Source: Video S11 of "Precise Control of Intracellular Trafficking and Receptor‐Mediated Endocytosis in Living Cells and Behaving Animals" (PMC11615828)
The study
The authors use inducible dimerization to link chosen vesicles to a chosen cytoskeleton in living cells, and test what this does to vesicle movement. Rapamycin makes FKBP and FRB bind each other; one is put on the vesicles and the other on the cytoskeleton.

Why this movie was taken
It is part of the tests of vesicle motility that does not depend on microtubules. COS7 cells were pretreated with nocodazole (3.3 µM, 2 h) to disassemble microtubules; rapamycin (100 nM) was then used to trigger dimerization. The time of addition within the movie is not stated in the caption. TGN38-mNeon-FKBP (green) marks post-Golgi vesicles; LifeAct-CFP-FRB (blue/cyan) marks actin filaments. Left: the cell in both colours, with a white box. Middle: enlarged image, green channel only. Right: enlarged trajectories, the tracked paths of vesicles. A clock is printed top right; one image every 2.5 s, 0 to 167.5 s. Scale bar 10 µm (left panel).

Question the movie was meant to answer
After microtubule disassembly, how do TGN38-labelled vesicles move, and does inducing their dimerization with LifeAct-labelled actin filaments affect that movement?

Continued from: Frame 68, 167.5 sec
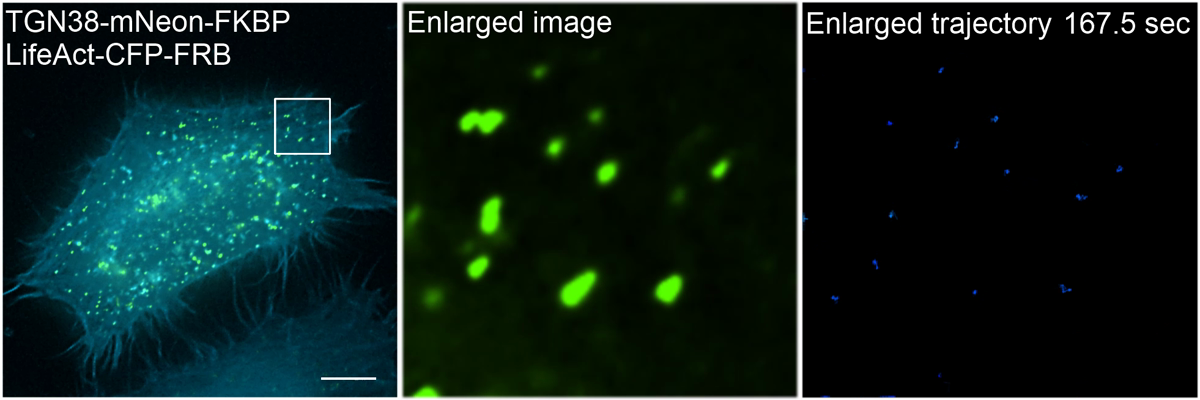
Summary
Carriers bearing TGN38-mNeon-FKBP normally depend on microtubule motors for long-distance travel. With microtubules disassembled by nocodazole, they stayed local from 0 to 92.5 s. Single carriers jittered or crept a few tenths of a micrometre, while clusters pivoted, parted and rejoined. A few faint puncta took steps of 0.5-1 µm, some possibly tracking mislinks. Crowding, the actin mesh and brief actin-based pulls could all contribute to this motion.

Rapamycin was added at 92.85 s. Single-carrier steps shortened within 10-20 s, clusters stopped rearranging from about 110 s, and in the boxed region steps settled at roughly a third of their earlier size (about 0.065 to 0.02 µm per 2.5 s).

LifeAct-CFP-FRB then appeared on the carriers: a few from about 110 s, one in ten by 117.5 s, half by 140 s, and a little over half at the plateau near 150 s. Over the same period the actin bundles kept their layout but faded, ending at about half their contrast. The probe was probably drawn from actin onto FKBP-bearing membranes, so binding is visible, although the links that hold the carriers are not.

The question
Without microtubules, TGN38 carriers move locally and without sustained direction (0-92.5 s; compare 32.5 and 75 s). After rapamycin, that residual movement falls: clusters rearrange to about 107.5 s, quieten by 117.5 s and remain nearly fixed at 140-167.5 s. Carriers do not drift together, so dimerization with LifeAct appears to restrain them and does not drive transport. Two other movies of the study support the link to dimerization: TGN38 carriers under nocodazole alone show no slowing over 120 s, and TGN38 lacking FKBP keeps moving after rapamycin (there with microtubules present). Neither is a matched control with LifeAct-FRB and nocodazole. Microtubule loss was not imaged here.

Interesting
1. LifeAct moves onto carriers while bundles fade (clear at 140 s). LifeAct binds actin with only micromolar affinity (PMC7717565), so strong FKBP-FRB binding may pull the probe off filaments and coat vesicles, which would weaken the tether. Confident of the gain, fairly sure of the fading, unsure of the cause: bleaching, focus or actin loss could dim bundles, and actin could assemble on carriers. The neighbouring cell's bundles soften somewhat even before the drug. Test: image an independent actin marker, with a LifeAct-CFP control lacking FRB.

2. Quieting comes before most of the LifeAct gain and does not track it: the central pear and upper pair gain little yet stay still, while the two brightest carriers still shift about 0.15 µm (147.5 and 150-155 s). A few links may suffice, or rapamycin may act otherwise. Moderate confidence; few carriers. Test: plot each carrier's mobility against its LifeAct gain across many cells, and repeat with a non-actin-binding LifeAct mutant.

3. Before rapamycin, paired bodies repeatedly separated and rejoined (for example 42.5-62.5 s and 80-90 s). They may be tethered neighbours or joined by thin necks. Confident of the behaviour, unsure of the structure. Test: super-resolution imaging, correlative electron microscopy, or bleaching one body to see whether the other refills it.

